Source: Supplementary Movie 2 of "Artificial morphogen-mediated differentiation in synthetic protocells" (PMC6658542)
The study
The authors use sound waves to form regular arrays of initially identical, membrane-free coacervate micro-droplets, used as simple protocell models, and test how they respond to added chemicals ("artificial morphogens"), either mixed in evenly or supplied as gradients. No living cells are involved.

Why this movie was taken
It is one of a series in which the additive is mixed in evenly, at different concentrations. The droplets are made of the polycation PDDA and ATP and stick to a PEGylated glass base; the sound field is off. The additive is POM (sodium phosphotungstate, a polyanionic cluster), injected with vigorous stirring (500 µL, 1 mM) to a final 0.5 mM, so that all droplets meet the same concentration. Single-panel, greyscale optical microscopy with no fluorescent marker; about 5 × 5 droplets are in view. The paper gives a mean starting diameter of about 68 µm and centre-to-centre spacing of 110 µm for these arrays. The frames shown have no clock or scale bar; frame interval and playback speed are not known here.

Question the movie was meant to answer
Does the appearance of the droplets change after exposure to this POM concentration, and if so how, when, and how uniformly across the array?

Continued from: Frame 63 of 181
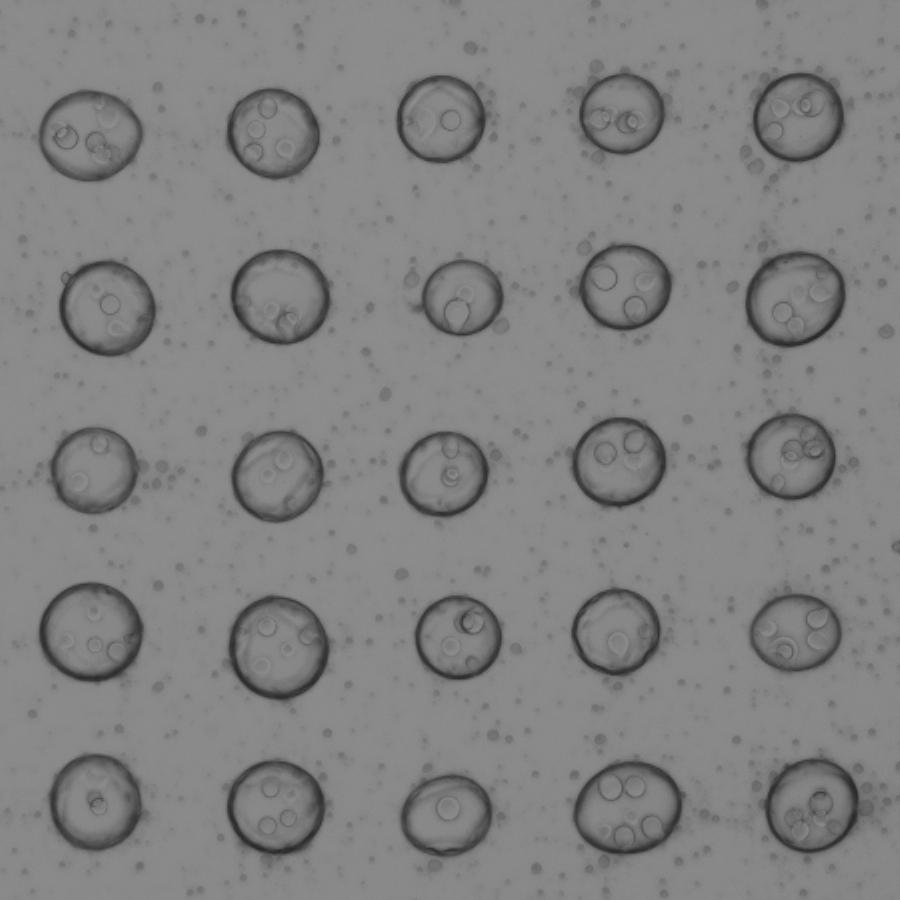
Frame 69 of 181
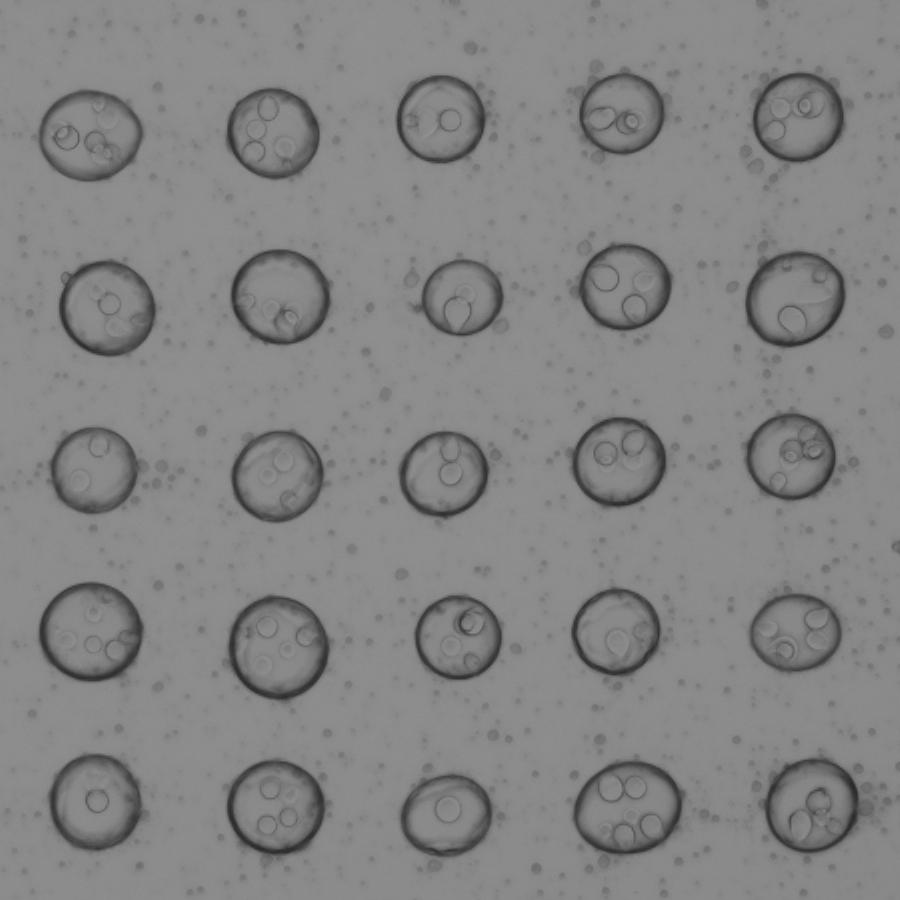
The protocells are now coarsening inside: neighbouring vacuoles are coalescing at several sites, about six times in as many frames. In the middle droplet of the array, two overlapping rings gave way to one slightly oval outline and, within a frame or two, to one round vacuole; an overlapping pair in the bottom-left droplet did the same in the same step. The rightmost droplet of the second row joined its two faint right-hand vacuoles and then, one frame later, its two lower ones. The bottom-right droplet and the top row's fourth droplet each fused a pair near the end.

These single, larger products persist, so the PDDA-rich films between vacuoles can rupture, and the matrix around many vacuoles remains fluid enough for interfacial tension to round them quickly. Persistent teardrops more likely reflect refraction or pinning near the rim than a gelled interior.

Fusion remains staggered, as the close pair in the bottom row's fourth droplet is still separate. Isolated vacuoles across the array also widened by several percent, so continued growth is probably what presses neighbours together. Outer diameters hold, so the restructuring remains internal.

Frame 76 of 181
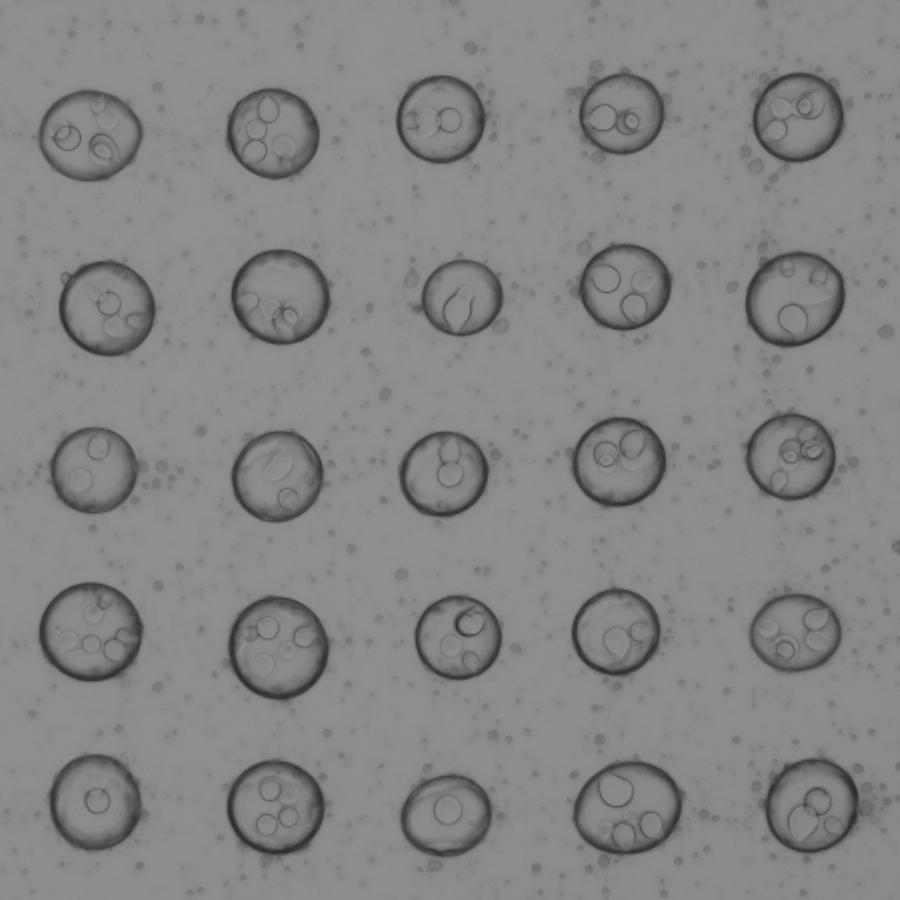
The protocells keep coarsening by vacuole coalescence, which has now reached the long-separate pair in the bottom row's fourth droplet. Those two vacuoles fused within one frame into a broad outline notched toward the rim. The notch then smoothed over several frames, leaving one larger, nearly round vacuole. The PDDA-rich film there evidently ruptured and retracted under interfacial tension, with the rim side yielding last, probably because the matrix near the surface is stiffer or pins the vacuole. The top-left droplet merged a cluster, and the bottom-right droplet fused again.

Relaxation is uneven. The two vacuoles in the third droplet of the second row joined late and are still elongated, and the second droplet of the third row has also kept an elongated product for several frames. This qualifies frame 69's quick rounding: POM–PDDA binding may have made the interiors locally viscous rather than uniformly fluid or gelled.

Isolated vacuoles widened by a further several percent while outer diameters held, so the watery phase is still growing as well as being repackaged. The inner arcs have faded in many droplets; the small droplets outside have lost contrast too, so focus or lighting may explain this as well as a smoothing surface layer.

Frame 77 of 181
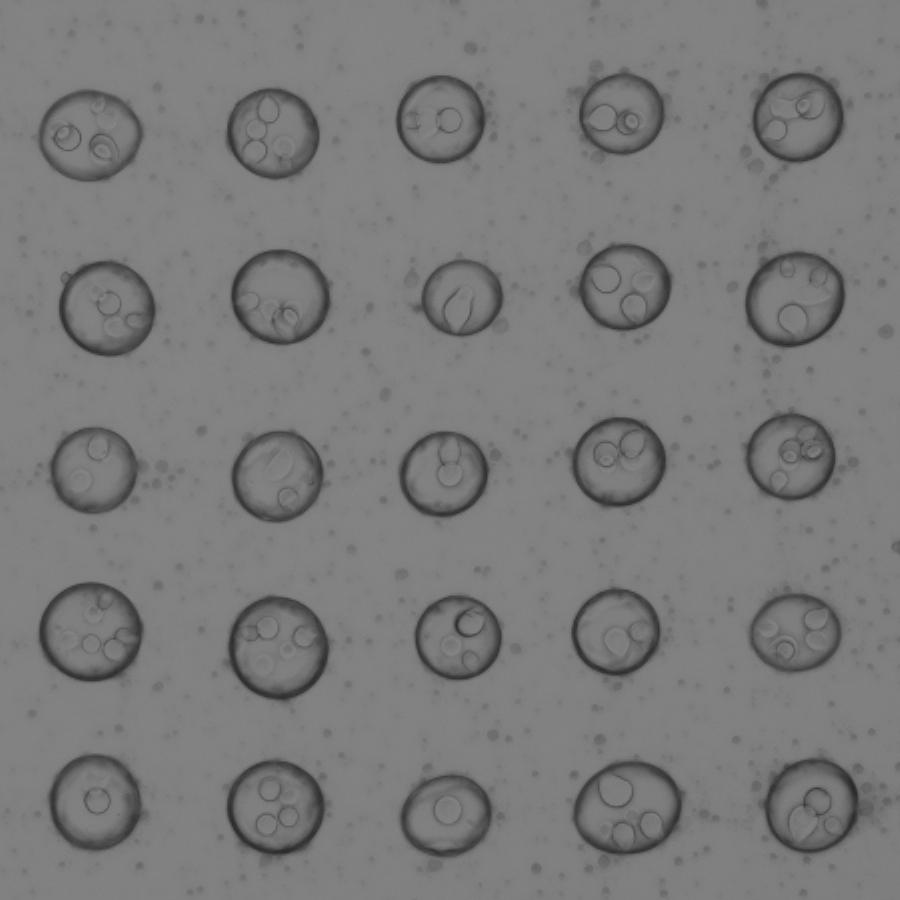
The protocells show one new vacuole fusion, in the rightmost droplet of the top row, while the rest of the array holds its structure. There, the pale round vacuole on the side toward the array's centre has lost its separate outline and opened, through the narrow gap on its far side, into a broad, flat-sided profile. That profile runs under the edge of the large dark-rimmed vacuole, which keeps its own round outline, so the partner is probably a paler neighbour at a different depth. The PDDA-rich film between them ruptured within this one step, leaving a shape that interfacial tension has not yet pulled round. The small, dark-rimmed inclusion overlapping the large vacuole and the vacuole below have not moved, so the change is confined to that contact.

Elongated vacuoles in the third droplet of the second row and the second droplet of the third row have not relaxed measurably, again suggesting that film rupture is fast but rounding is slow where POM–PDDA binding or pinning resists flow. Outer diameters hold, and the abrupt darkening affects the water equally, so it is illumination.

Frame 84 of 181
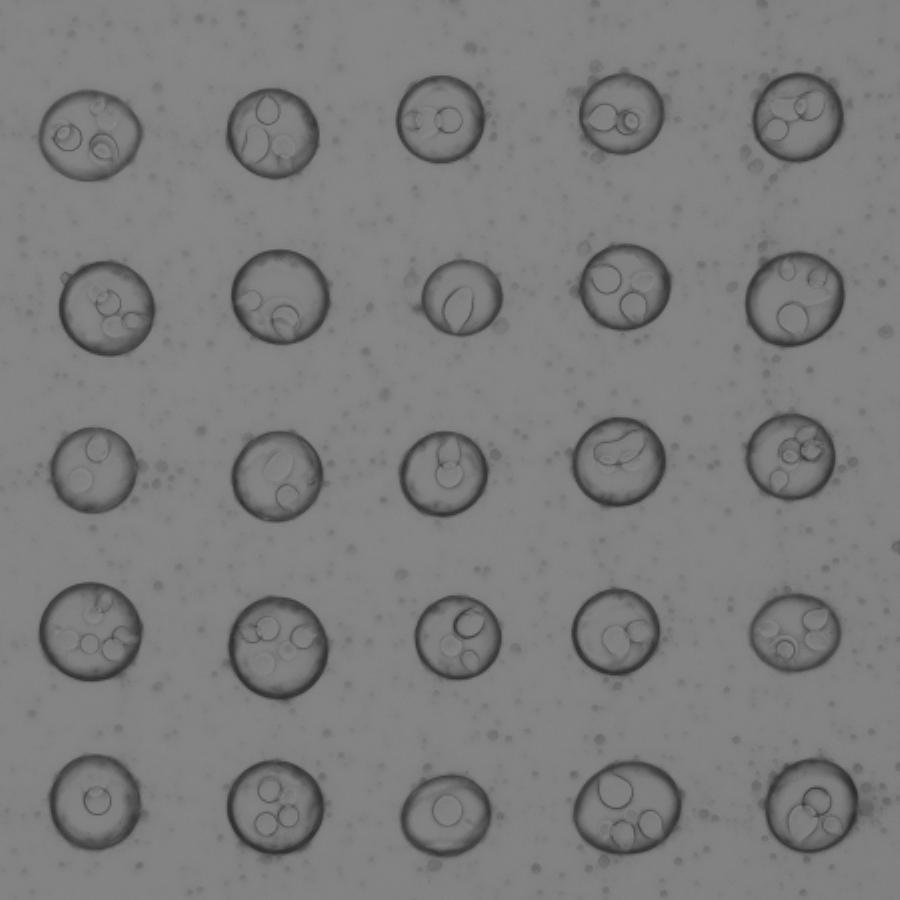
The protocells keep coarsening, and one fusion is caught midway. In the fourth droplet of the third row, two vacuoles still separate at frame 79 are joined by a narrow neck at 81. The neck then widens into a bean-shaped vacuole that has not yet rounded. The PDDA-rich film evidently ruptured and interfacial tension is driving it back, slowed by viscous matrix or pinning near the rim.

The two left-hand vacuoles in the top row's second droplet also become one elongated vacuole. In the second droplet of the second row, the hooked product formed at frame 56 and the pale vacuole beside it give way, in the step to frame 80, to one larger, rounder outline. That site has therefore probably fused twice, the second time reshaping a product that had scarcely relaxed for more than twenty frames.

Older elongated vacuoles in the third droplet of the second row and the second of the third are smoother and fuller, so the matrix around them is slowly flowing, not set. The middle droplet's touching pair stays distinct, through a stable film or a depth difference. Outer diameters hold, so coarsening mainly reduces internal interface.

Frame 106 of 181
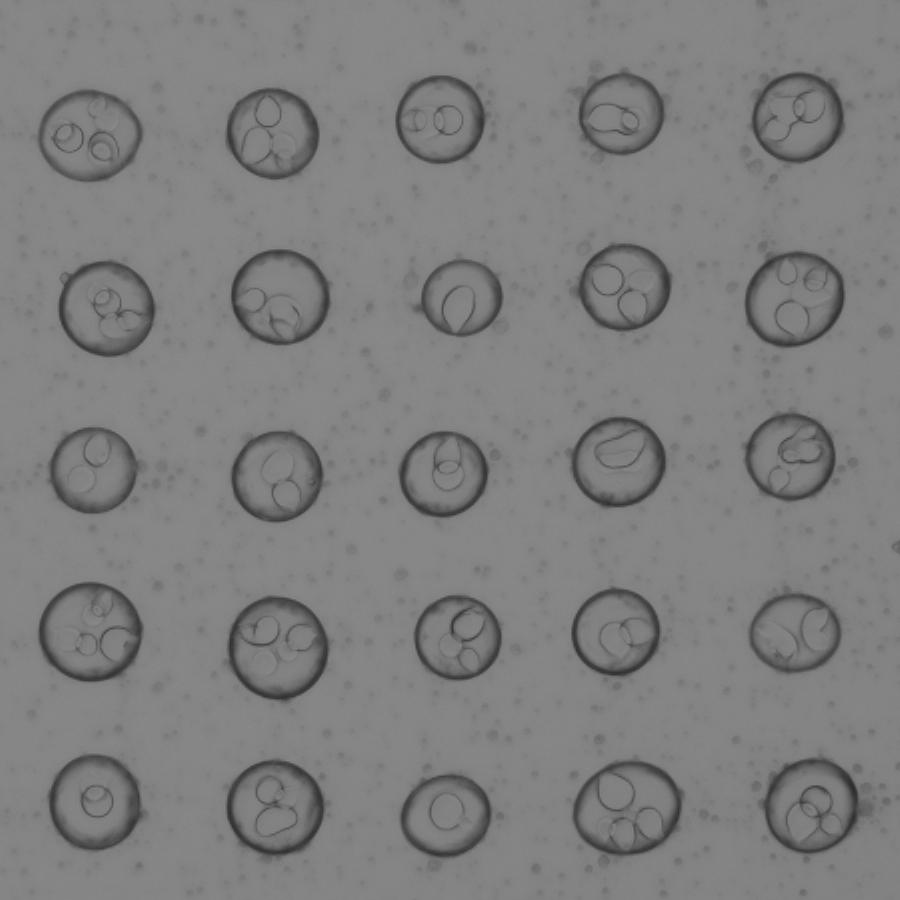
The protocells keep coarsening, less often per frame than at 63–76, but at sites spread across much of the array. In the bottom row's second droplet, two vacuoles still separate at frame 91 are one dumbbell by 95, then only a smoother bean at 106. The PDDA-rich film therefore ruptures quickly, while interfacial tension reshapes the product slowly against a viscous or locally pinned matrix. The rightmost droplet of the fourth row reduces its cluster to two large vacuoles, and pairs fuse in that row's first two droplets. The top row's fourth droplet joins its two vacuoles at 89, and its rightmost droplet opens the lower vacuole into the adjoining compartment at the very end. In the rightmost droplet of the third row, a cluster opens late into an irregular, unrelaxed compartment.

The frame 84 bean in the third row's fourth droplet kept a sharp cusp until 102, then became a fuller oval in one step. A sudden opening into a fainter overlapping vacuole, or the snapping of a film remnant, fits better than slow flow. The second row's second droplet also opens abruptly again at 104. The middle droplet's pair shows crossing outlines, so the two overlap in depth.

Isolated vacuoles continue to widen, though more slowly than before frame 76, while outer diameters hold.

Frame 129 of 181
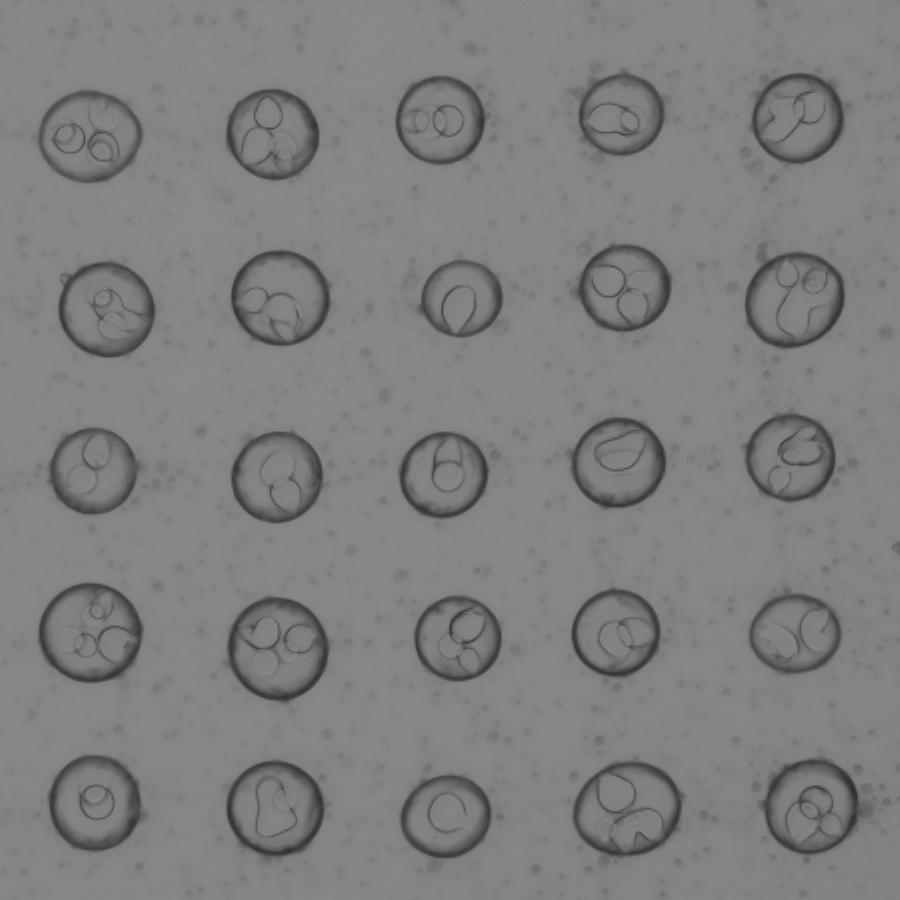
The protocells keep merging vacuoles at scattered sites, but the products are increasingly slow to round. In the rightmost droplet of the second row, the lower vacuole opens into a long, irregular compartment by frame 110. In the bottom row's second droplet, the bean joins the vacuole above it by 117, and the resulting hourglass barely relaxes by 129. The lower vacuoles of that row's fourth droplet also unite, leaving a sharp cusp near the rim, probably a remnant of the ruptured PDDA-rich film. The second row's leftmost droplet probably fused a pair too, as did the pale upper pair in the top-left droplet.

In the middle droplet, the lower arc of the lens between the two crossing outlines breaks just after frame 111, and its free end draws back toward one side by 114. That is how a ruptured film retracts, so those long-touching vacuoles have most simply fused across their contact.

The oval in the third row's fourth droplet has almost stopped changing. Progressive POM–PDDA binding may be stiffening the matrix, although larger vacuoles pinned at the rim would also relax slowly.

Many droplets are unchanged and outer diameters hold, so remodelling remains internal and uneven.

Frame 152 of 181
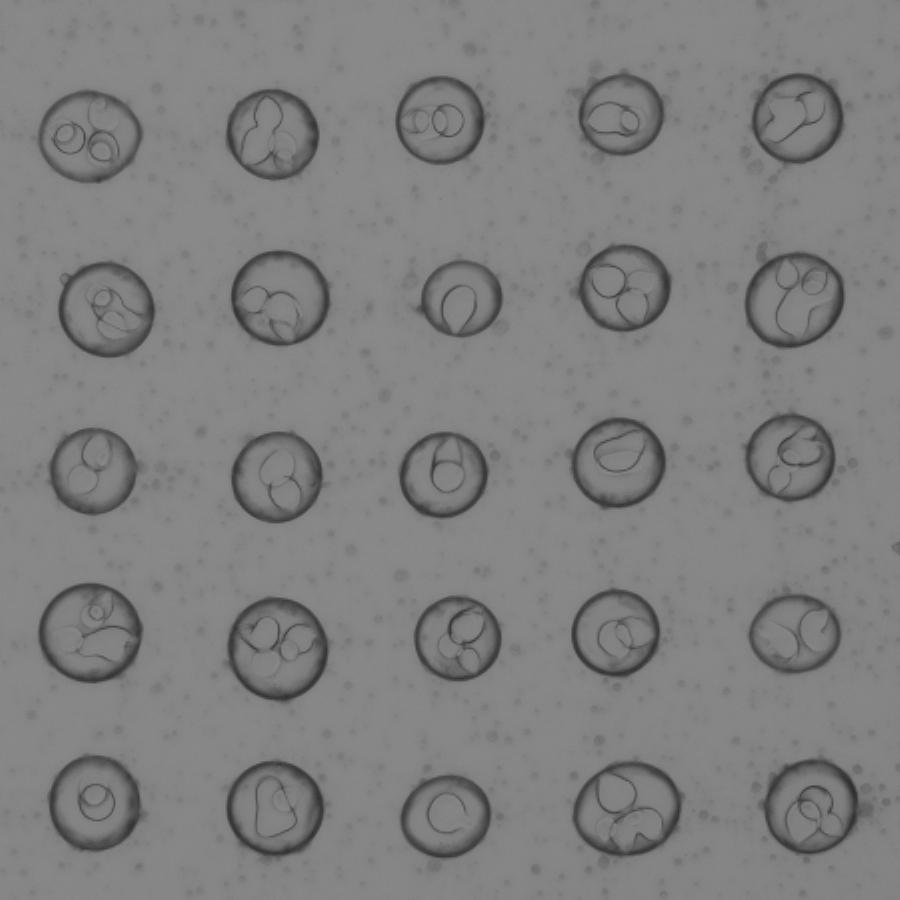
The protocells keep coarsening, but fusion is now confined to a few sites and its products stay far from round. In the leftmost droplet of the fourth row, the small central vacuole joins its larger neighbour between frames 133 and 137. The resulting long, wavy compartment then barely changes to 152, so the PDDA-rich film gives way much faster than interfacial tension can reshape the product. In the top row's second droplet, the upper and lower-left vacuoles have become one hourglass, and the rightmost droplet of that row has probably opened its round vacuole into the adjoining compartment. In the bottom-right droplet, the small lower vacuole opens at 146 into the one above it, and the short neck widens only slightly afterwards.

The cusp in the bottom row's fourth droplet persists, while the hourglass in that row's second droplet has smoothed only slightly. Stiffening by POM–PDDA binding or pinning could cause this.

In the second droplet of the fourth row, the small vacuole that had long lain partly under the right-hand one becomes a distinct lobe at 133–134, as the larger vacuole's dark edge breaks there. The two have probably fused, and the lobe has not been absorbed. Outer diameters hold, so there is still no measurable net swelling.

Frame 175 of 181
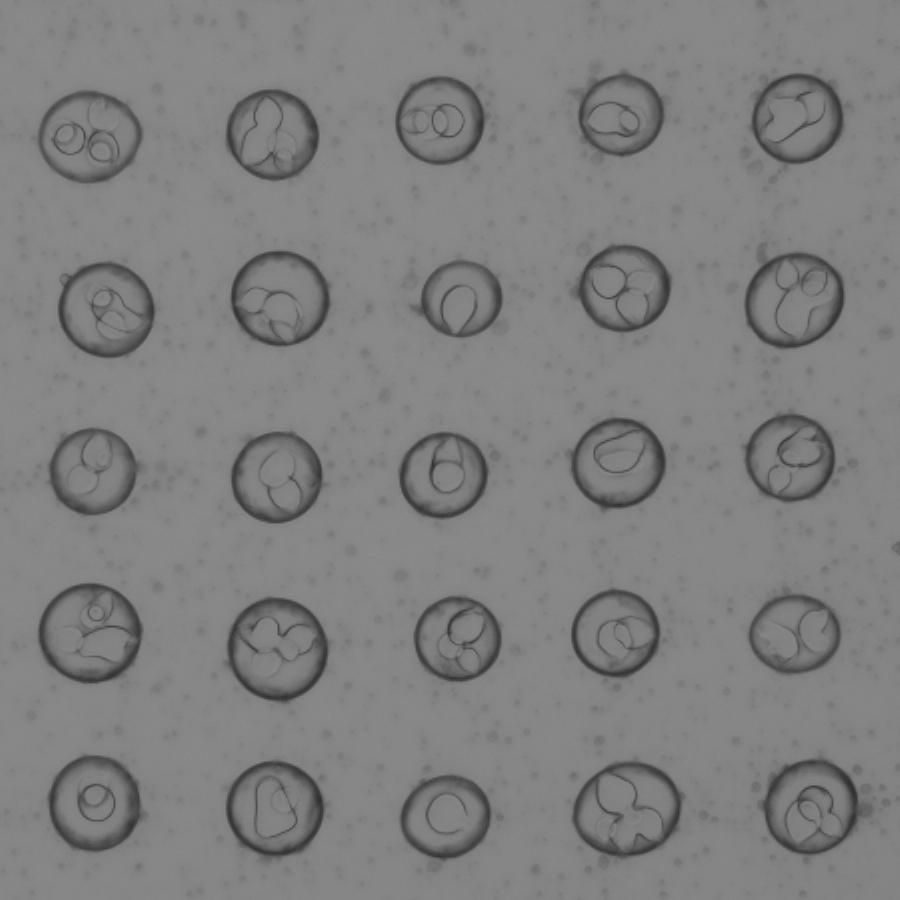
The protocells are near the end of coarsening: most vacuoles are static, and clear fusion is limited to two droplets, in both only at the end of the interval. In the second droplet of the fourth row, the right-hand vacuole with its small lobe stays separated from the left-hand vacuole by a thin dark film until 173. The film then gives way at 174, and a widening neck leaves one scalloped compartment by 175. The small lobe lies at the point of contact, so it bridged the gap between the larger two.

In the bottom row's fourth droplet, the upper vacuole stays closed until 173, then opens through a narrow neck into the cusped compartment by 175. The PDDA-rich film in both droplets still ruptures abruptly, but older wavy and hourglass compartments elsewhere have hardly rounded. Interfacial tension is therefore strongly resisted, probably by a matrix stiffened through POM–PDDA binding or by pinning at the rim, though some local fluidity remains.

Isolated vacuoles have almost stopped widening and outer diameters hold, so water already inside is mainly being repackaged.

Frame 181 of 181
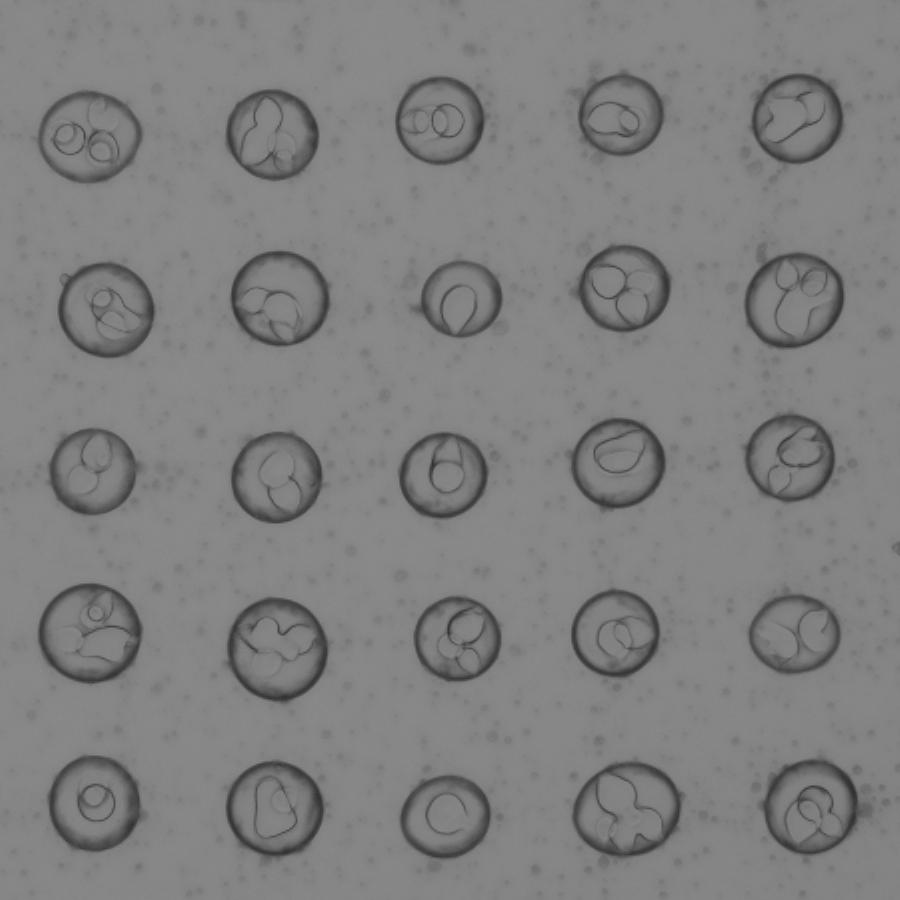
The protocells have almost settled: no new vacuole fusion is visible, and the two newest products are relaxing. In the bottom row's fourth droplet, the narrow neck has widened and its hooked edges have drawn back into smoother curves. In the second droplet of the fourth row, the notches of the scalloped compartment have also softened. Interfacial tension can therefore still move the PDDA-rich matrix, most readily where a freshly broken film leaves sharp curvature. Older hourglass and wavy compartments scarcely change, so frame 175's stiffening is not required everywhere; weaker driving force at gentle curves and pinning at the rim could also slow them.

The array ends as vacuolated protocells, each with one to several compartments, although all began clear and met the same POM concentration. The response was array-wide but staggered, probably because vacuole nucleation and film rupture are local, chance events. Outer diameters hold to the end, and a continuous POM–PDDA membrane, though plausible, remains unproven by these images.

